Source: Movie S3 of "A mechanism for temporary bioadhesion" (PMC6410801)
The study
The authors investigate how the marine flatworm Macrostomum lignano repeatedly attaches to and releases from surfaces using adhesive organs in its tail plate. They test the role of candidate genes by RNA interference and observe how the treated worms behave on a substrate.

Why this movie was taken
It is one of a set of RNAi recordings (control, single and double knockdowns are separate files). Adult worms had their tails amputated and were treated with double-stranded RNA against one gene, Mlig-ap1, during 9 days of tail regeneration, then observed live. The label in the frames reads "RNAi Mlig-ap1". Single panel, low magnification: the worm appears pale on a dark background. No fluorescent marker is described. A transparent tube seen at lower right in the last frame is probably a pipette tip, but the paper does not say so. No clock or scale bar is seen in the two frames checked; frame interval and playback speed are not stated. Many frames are duplicates (about 331 distinct of 1,654).

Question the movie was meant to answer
How does a worm treated with Mlig-ap1 dsRNA move and interact with the substrate after regrowing its tail?

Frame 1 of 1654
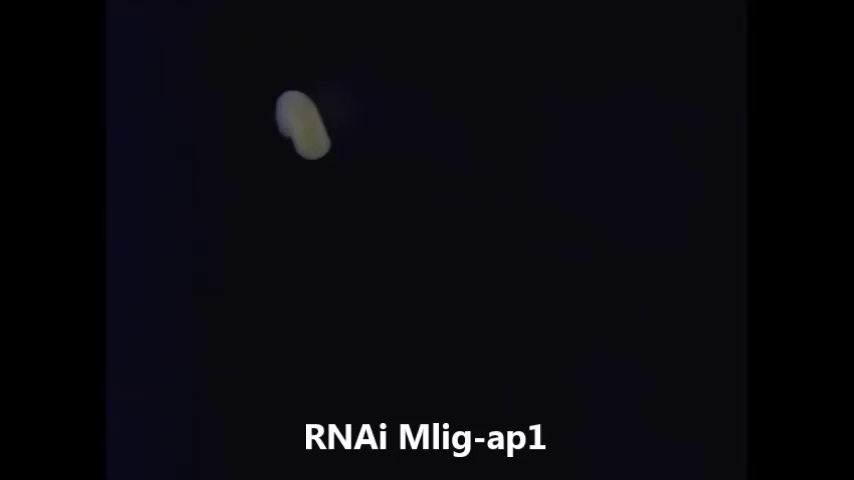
This is a single *Macrostomum lignano*, a millimetre-scale marine flatworm that glides on the cilia of its epidermis and bends and shortens with its body-wall muscles. To hold on, it uses roughly 130 small adhesive organs in the tail plate. Each combines an adhesive gland cell, a releasing gland cell and a modified epidermal anchor cell, whose microvilli surround the gland outlets and take the load. In the mechanism proposed from this study, the secreted protein Mlig-ap2 binds the substrate and Mlig-ap1 links it to the anchor cell's glycocalyx; a negatively charged releasing secretion then disrupts that link. Regrowing the tail under RNAi makes the worm build new glands while Mlig-ap1 transcript is being depleted, so the movie asks whether it can still grip when one layer of the glue is reduced.

At the start the worm is short and plump, with a notch along one flank that suggests it is folded on itself, probably by muscle contraction, rather than stretched out for gliding. Head and tail cannot be told apart, nor can the adhesive organs be resolved. A still posture also cannot separate gripping from simply resting, so attachment remains untested; movement or a disturbance will be needed to reveal it.

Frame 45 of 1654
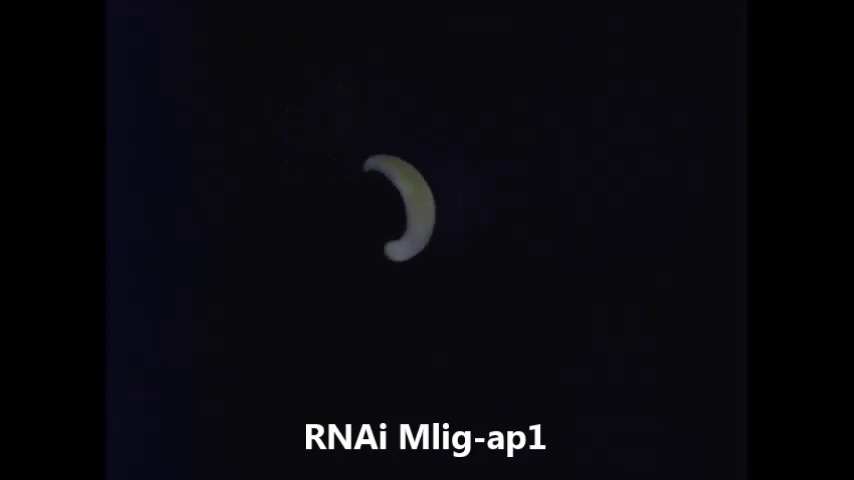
The worm unfolds and begins travelling, confirming the earlier suspicion that it was bent double. A pale, blunt end extends first and then turns repeatedly, with the body following in a curve; this is probably the head exploring, so the two ends can now be tentatively told apart. Epidermal cilia likely provide the forward drive, while body-wall muscles on opposite sides contract to steer and lengthen the animal. The pigmented gut, probably containing the diatoms these worms eat in culture, lies toward the tapered trailing end.

That rear end lags briefly while the front stretches out, then swings and moves along with the body. The tail is therefore not held at one spot throughout the interval. The lag could be a short grip or simply elongation before the rear catches up. Worms with working adhesive also release to glide, so this free movement shows intact locomotion but does not yet reveal an adhesion defect.

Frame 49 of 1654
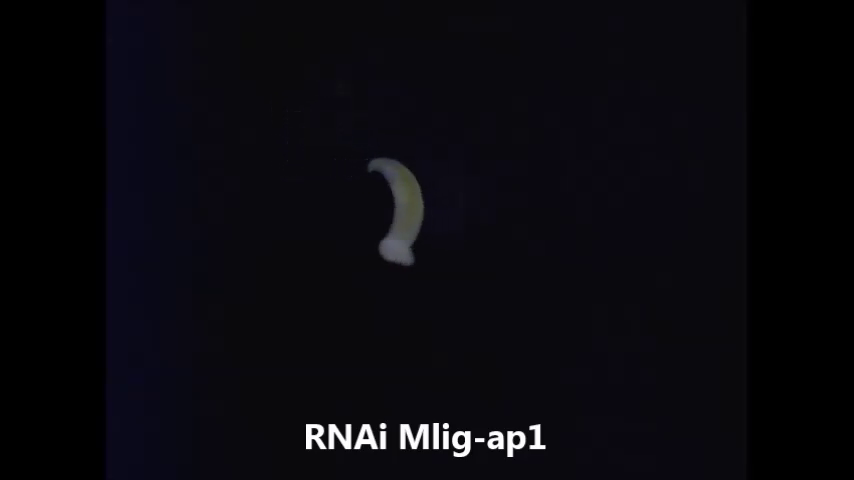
The worm loosens its C-shaped bend and swings its pale, blunt end toward the other flank, while the mid-body shifts toward the inside of the curve. Such a quick change across the body most likely comes from body-wall muscles relaxing on one side and shortening on the other, since ciliary gliding alone would not reshape the animal.

The pale end now looks broad and lopsided, like a hammer. It may be shortening as it turns, although its abrupt straight border with the trunk suggests that video compression has joined two successive positions. A flared end would also fit a spread tail plate, so the earlier head-tail assignment remains tentative.

The tapered end keeps its hook and shifts only slightly, so it may be acting as a pivot. Over so short an interval, that does not demonstrate adhesion: a free end could lag equally while the opposite end bends. The effect of Mlig-ap1 knockdown on grip is still untested.

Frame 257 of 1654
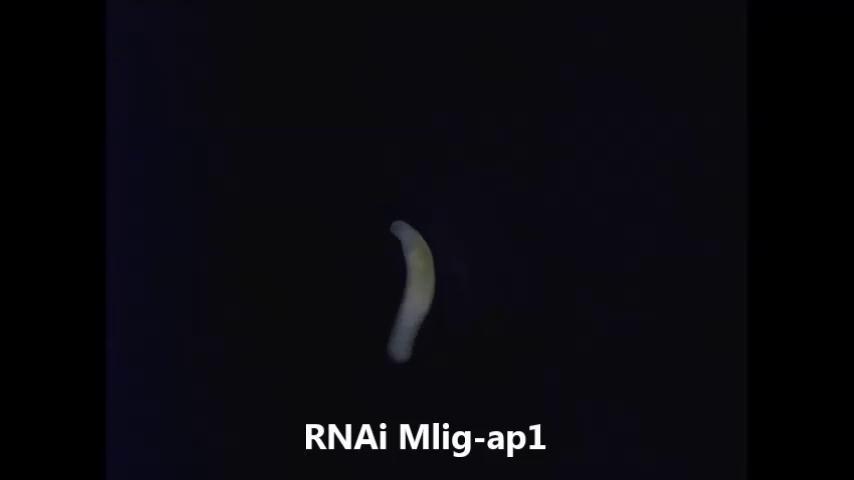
The worm explores freely, making two tight U-turns and gliding between them. Its long pale end curls back past the tail, leads a stretched glide, doubles back again and then leads the return, with the diatom-coloured gut behind it. Since the pale end leads in both directions, it is almost certainly the head. The hammer-like flare comes and goes at this same leading end, each time just as it turns, so it is probably a head bent sharply or shortened by its muscles, and I would drop the spread tail-plate reading. Ciliary drive probably provides the gliding, while body-wall muscles shorten one flank and then the other to produce the C and S bends.

The tail tip stays fairly near one place during the first reversal, which could be a weak grip or simply a tight turn, but it then shifts repeatedly and follows the body. There is thus no lasting anchorage. That would fit weakened adhesion after *Mlig-ap1* knockdown, but control worms also release to glide. Locomotion and steering look intact; nothing has yet challenged the worm's hold.

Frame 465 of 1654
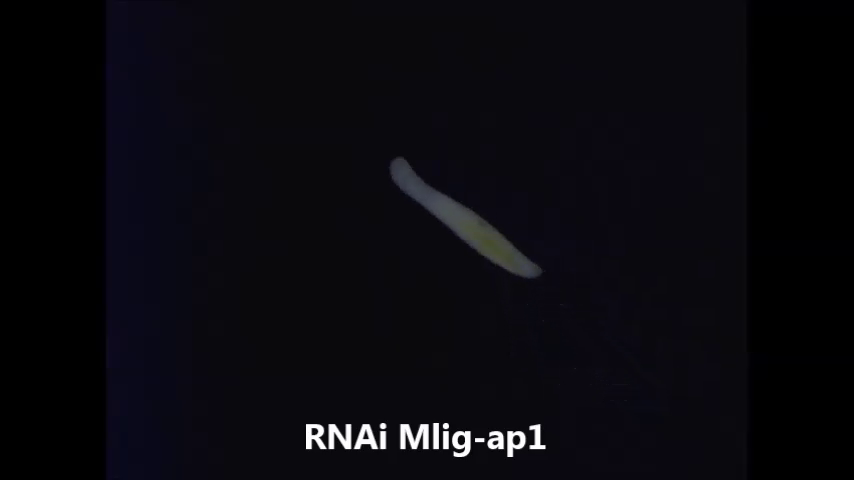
The worm keeps searching, gliding across the dish, shortening, turning tightly and then setting off back across its path. The pale head leads on both legs, which supports the earlier head-tail assignment. Before the turn the trunk becomes shorter and thicker, probably as longitudinal muscles contract; on the return it is straight and slender, as expected when those muscles relax and circular muscles squeeze the body longer. The fast return glide, close to a body length in the last stretch, is probably ciliary.

During each change of heading, the tail tip moves little while the head swings round, and it often stays hooked. It then travels with the body without the trunk visibly stretching against a fixed point. A brief, weak hold followed by release could do this, but so could a passive rear pivoting during a turn. Repeated free trailing is consistent with poor grip after *Mlig-ap1* knockdown, yet an undisturbed control worm could also glide like this, so adhesion remains untested.

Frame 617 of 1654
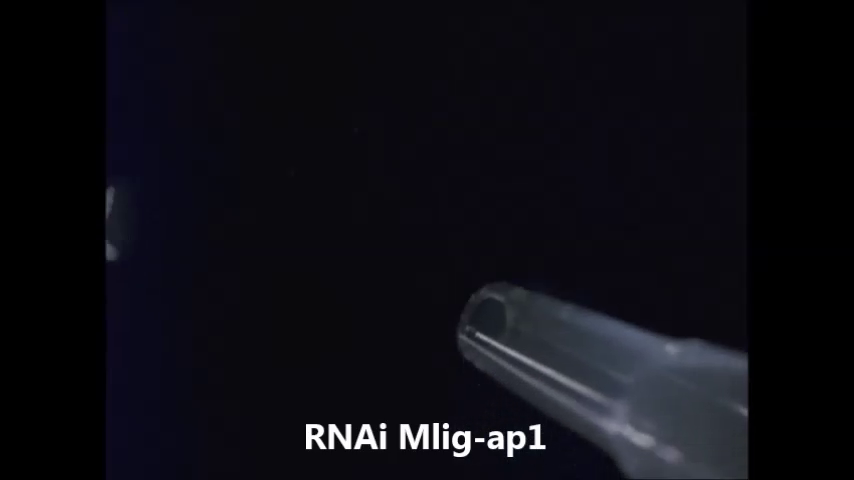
The worm is squirted out of the pipette, so it has been picked up before any removal is seen. It first glides out of view head-first, with the tail trailing close behind and no stretching against an anchor, so the tail is free as it leaves. After an empty interval the pipette tip is suddenly in place, and a worm, presumably the same one, bursts from its mouth as a blur. Its body now measures only about half its earlier length, too large a change for contraction alone, so the recording was probably edited to a lower magnification and the first pick-up left out.

The jet carries the worm more than two body lengths almost at once. It then slows, bends into a C, and slides out of the field together with a shift of the tip, probably because the dish was moved. It is back at the edge of view, curled, as the tip comes closer. The curl is probably longitudinal muscle contraction, perhaps a startle response to the flow.

Being expelled says little about grip, because the worm was in open water. It does set up the test: worms with working glue can grip and release several times within a minute (PMC4016567), so what matters is whether this animal can take hold before the next pull.

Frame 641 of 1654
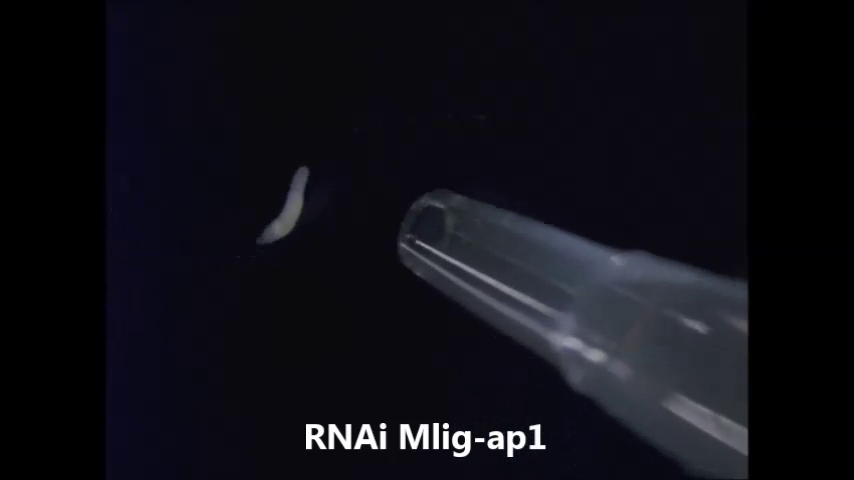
The worm recovers from its curl near the pipette, its C opening into a nearly straight trunk before the blunt, paler head bends sharply aside. These bends are muscular and show that being expelled did not stop motor control.

The worm also ends up roughly two body lengths farther into view and closer to the opening, but little of this is likely to be gliding. It first slides broadside rather than head-first, about three times faster relative to its length than in the earlier glides, so the dish was probably moved to bring it into view, or flow carried it. Travel then slows as the body straightens and turns, and here cilia may contribute.

The tapered tail shifts with the body throughout and the trunk never stretches against a fixed point, so no firm hold shows. If the dish was moved, a gripping worm would travel with it too, so *Mlig-ap1* knockdown is still untested. The tip is now within about two body lengths of the animal.

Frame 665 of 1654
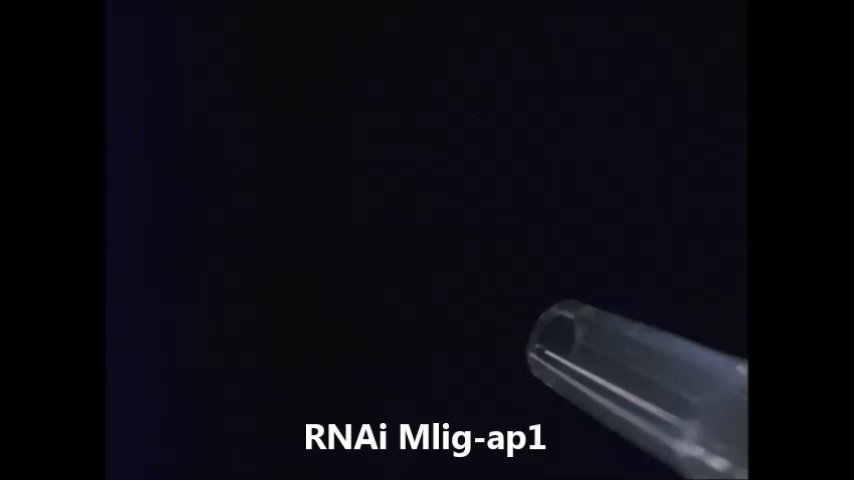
The worm is sucked into the pipette, the first clear pull on its grip. One moment it lies bent about two body lengths from the opening; in the next distinct image it is a faint, drawn-out streak running straight to the rim, and then the dish is empty while the tip stays still and only later withdraws. Neither ciliary gliding nor a muscular turn could do this, so water flowing into the tip must have carried it.

The trailing end of the streak already lies well over half a body length from where the tail had been, so the tail has left the dish with the rest of the animal. Its length comes at least partly from motion during the exposure and need not mean a body pulled taut. No part of the worm stays behind.

This fits a tail that could not bear load, as expected if *Mlig-ap1* knockdown leaves the substrate-bound glue poorly joined to the anchor cells. However, a worm that had not attached would be drawn in too, so the comparison with controls matters.

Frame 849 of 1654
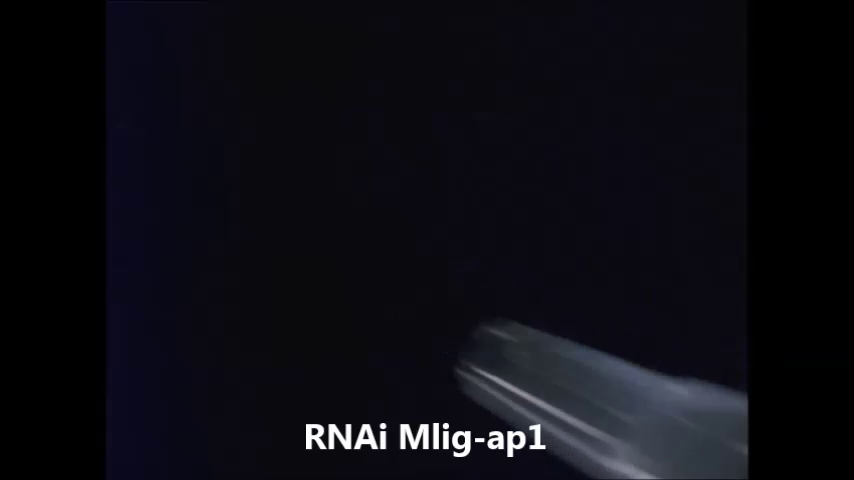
The worm is released and then lost to the pipette a second time, so its failure to hold now looks repeatable. After a long empty stretch it comes out through the mouth of the still tip, head and trunk crossing the rim, which confirms that the first loss was uptake. The jet carries it a few body lengths, it slows, and it settles as a tight curl.

As the pipette closes to less than a body length, the worm uncurls and bends the other way, and its body shifts by roughly half a body length toward the opening. Its body-wall muscles therefore still work; the shift could be gliding or a gentle draw of water. In the next distinct image it is gone, with nothing pale left in view, and the tip then starts to withdraw. The moment of removal is not caught, but suction is the likeliest cause, since the same tip took the worm before.

The shift toward the tip and the clean loss give no sign of a fixed tail. Two losses fit poor load-bearing after *Mlig-ap1* knockdown better than one chance loss, but prior attachment remains unproven.

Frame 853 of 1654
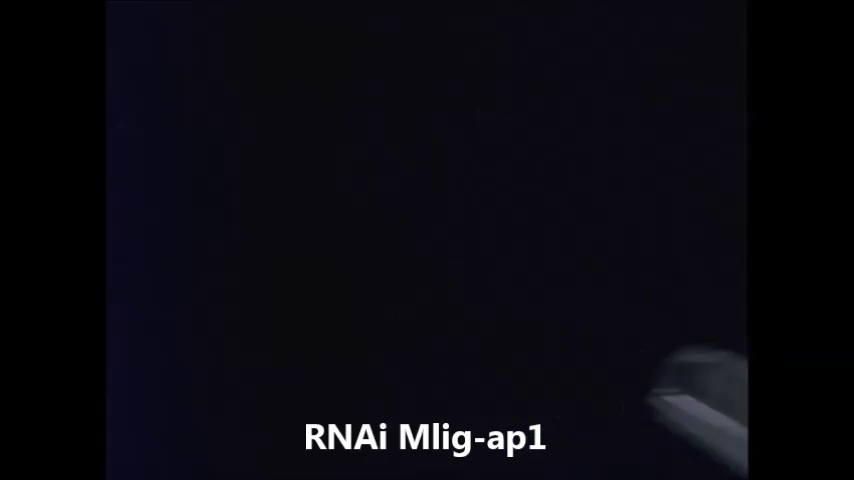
The worm has not held its place: as the pipette draws back, the patch of dish it had covered is bare, with no pale body or tail left there. This rules out one alternative to the second loss, that the worm was still attached but hidden behind the tip. An animal held by its tail plate would be expected to reappear there once the tip cleared, unless the dish itself had been moved.

The visible part of the retreating tube shows no worm either, but after the first uptake the animal also passed beyond view at once, so an empty-looking tip does not argue against suction. The complete loss fits adhesive organs that bear little load after *Mlig-ap1* knockdown, but it adds no new test of grip. The worm may not have been attached when the flow hit, and only comparison with controls can settle that.

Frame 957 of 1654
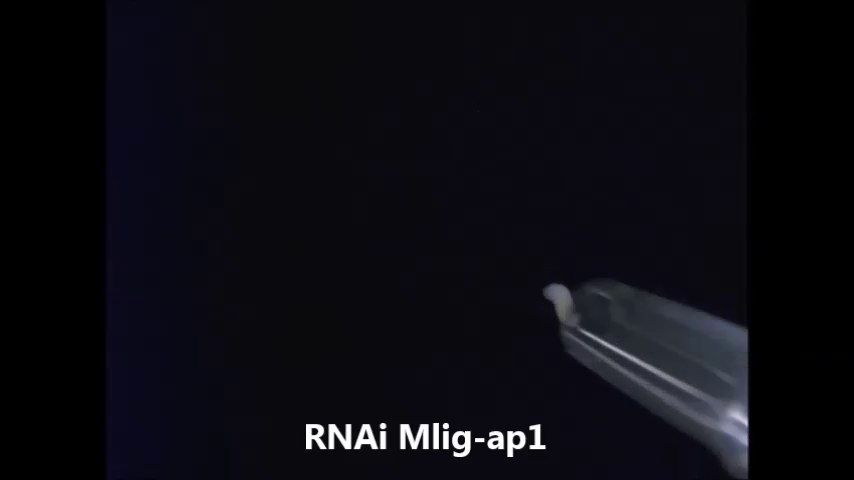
The worm is put back on the dish by the pipette, and a third challenge to its grip is set up. It appears suddenly in front of the still mouth, travels away from it, slows within about half a body length and comes to rest, as expected of an animal expelled in a weak jet. The faint streak beside it persists once it has stopped, so it is probably a compression ghost.

The worm first tightens its C, then becomes slimmer and S-shaped as the pipette comes right up to its tail. The pale head, which had curved toward the tip, now bends away. Body-wall muscles probably shorten the opposite flank, perhaps in response to touch or flow, so neuromuscular control survives the earlier handling.

Once settled, the body stays within about a tenth of a body length while it changes shape. A weak tail hold is possible, but so is simply resting: no pull is evident yet, and the trunk is not drawn taut from a fixed tail. *Mlig-ap1* knockdown has therefore not been tested again so far.

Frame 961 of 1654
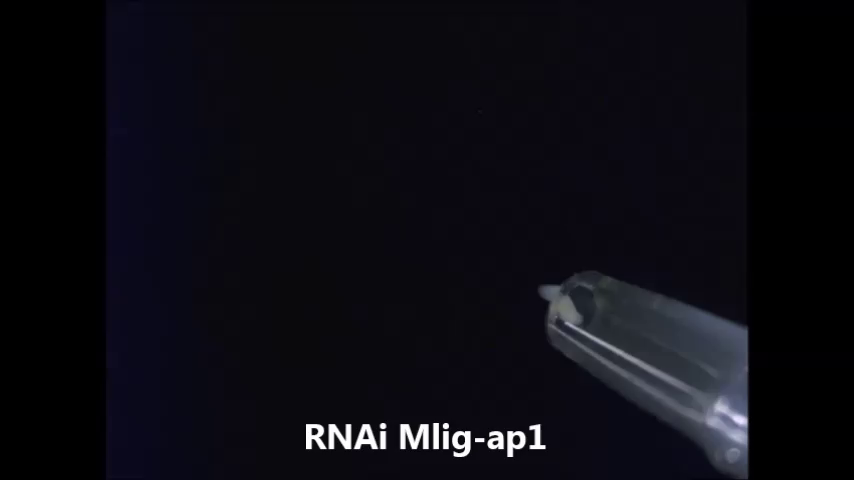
The worm stays almost where it was while the pipette mouth slides over its rear half, so this is close contact rather than a loss of grip. Its pale head sticks out past the rim, and the gut-bearing trunk and tail now show through or inside the opening. It was the tip that advanced, since both ends of the worm remain near their previous places. Suction has therefore not clearly drawn it in, nor has a jet expelled it.

The head changes from a rounded hook to a narrower, straighter point directed away from the tube. Body-wall muscles are probably extending it, perhaps as avoidance of touch, although tilting could also narrow it. The apparent break and thickening at the rim are probably refraction through the plastic.

Holding position with the tail beside the tip could reflect residual adhesion after *Mlig-ap1* knockdown, but without evident flow the worm need not be gripping. The third challenge is in place, not yet decided.

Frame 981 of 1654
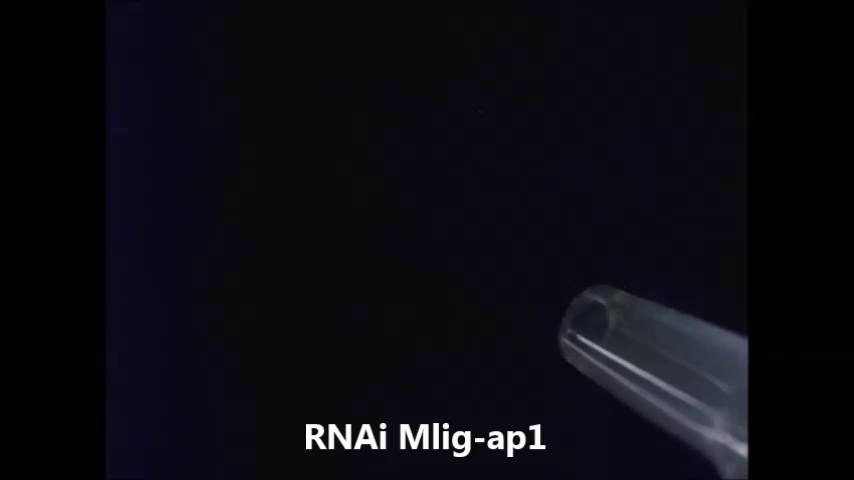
The worm is lost to the pipette a third time, almost certainly by suction. Its head was outside the rim and its trunk inside or beneath the opening; in the next distinct image the whole animal is gone, while the tip has barely moved and only later draws back. The worm could not have crawled clear that fast, and no body appears on the dish ahead of the mouth, where a jet would have sent it. A bright boundary inside the tube, perhaps the liquid's meniscus, changes at the same moment, consistent with fluid moving. The visible tube looks empty, but earlier uptake also carried the worm beyond view almost at once.

No body remains attached by the tail plate, and no taut stretching is caught. This weakens my suggestion of residual adhesion: any hold was too weak to last against this pull. Three rapid losses fit poor load-bearing after *Mlig-ap1* knockdown, probably because the glue is poorly linked to the anchor cells. They cannot show whether the tail had attached first, and suction this close is a severe test, so control worms remain the key comparison.

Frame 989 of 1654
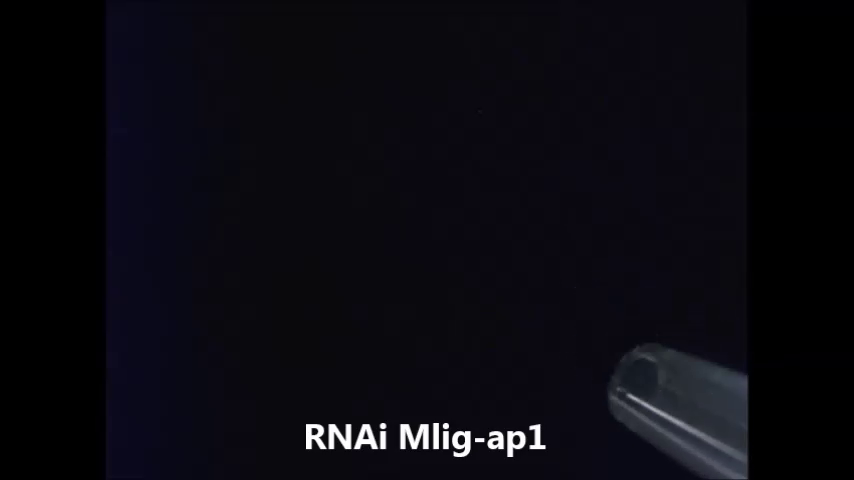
The worm stays gone after the third pull: as the pipette draws back, the dish it uncovers is bare, with no body or tail left there. As after the second loss, this makes it unlikely that the worm was still gripping unseen behind or beneath the tip. The animal is probably inside the pipette, beyond the visible part of the tube.

The bare patch strengthens the evidence for removal, and fits weak load-bearing between glue and anchor cells after *Mlig-ap1* knockdown. It is not a new test of grip: whether the tail plate had attached before the pull remains unknown.

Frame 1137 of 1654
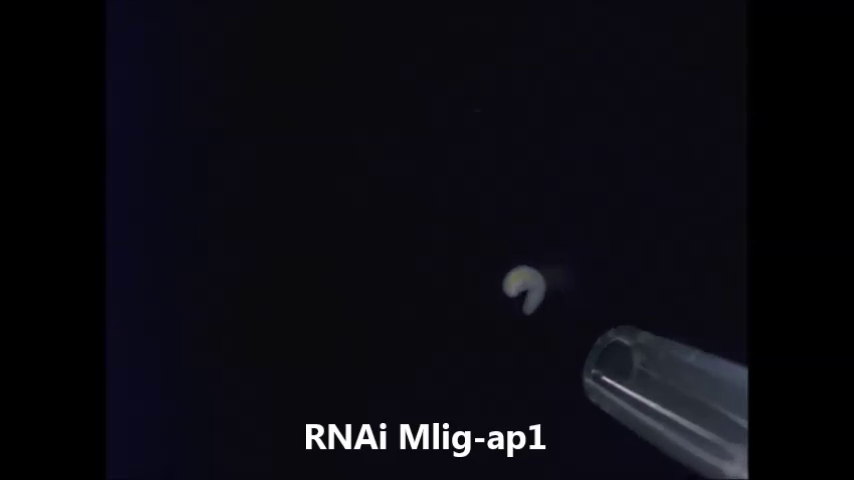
The worm is expelled again, presumably the same animal, and turns nearly on the spot while a fourth challenge to its grip is set up. The dish stays empty at first. The worm then appears in one step, curved, more than a body length in front of the still mouth. It tightens almost into a ring, extends its pale head away from the tip, and finally hooks it back toward the tip in a C. Longitudinal muscles probably shorten alternate flanks to make these bends, so repeated handling has not abolished its motor control.

The body centre stays within about a third of a stretched body length while the head sweeps widely. The tail could be a weak pivot, but the rear also reorients and the trunk is never pulled taut, so an unattached worm circling in place fits equally well. *Mlig-ap1* knockdown may allow brief contact that cannot bear load. The pipette edges closer, but no pull tests this yet.

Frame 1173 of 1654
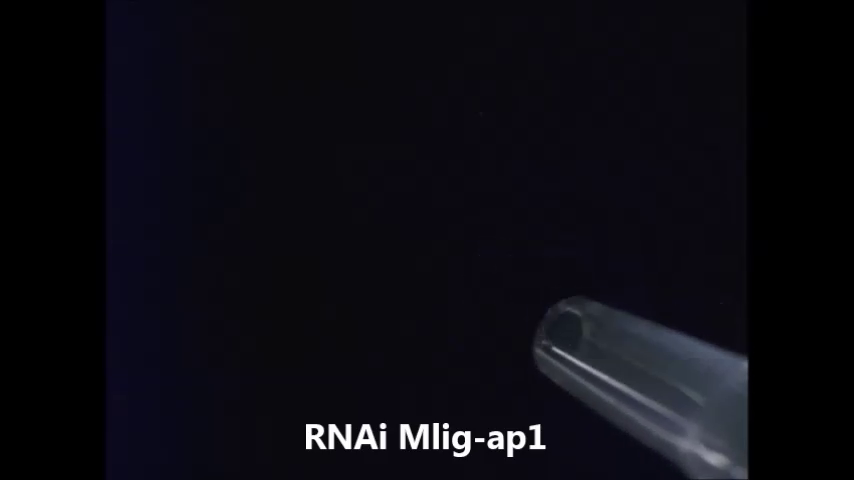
The worm is lost to the pipette for a fourth time, and here it moves with the mouth before it vanishes. As the tip comes over it, the worm first stays where it was, with the same C-shape seen through the plastic. It then appears as a compact, bright ball framed by the opening, either because its longitudinal muscles contract in response to touch or flow or because it is turned end-on, and it shifts by nearly one curled width along with the advancing tip. In the next distinct image it is gone while the tip stays still, most likely drawn up the tube, as in the first uptake. Withdrawal leaves bare dish behind.

A firmly glued tail should have stayed put while the body stretched away from it. Instead the whole animal seems to move as a unit, although refraction through the plastic could exaggerate the shift. This fits weak coupling between glue and anchor cells after *Mlig-ap1* knockdown better than the earlier losses did, but attachment beforehand is still unproven.

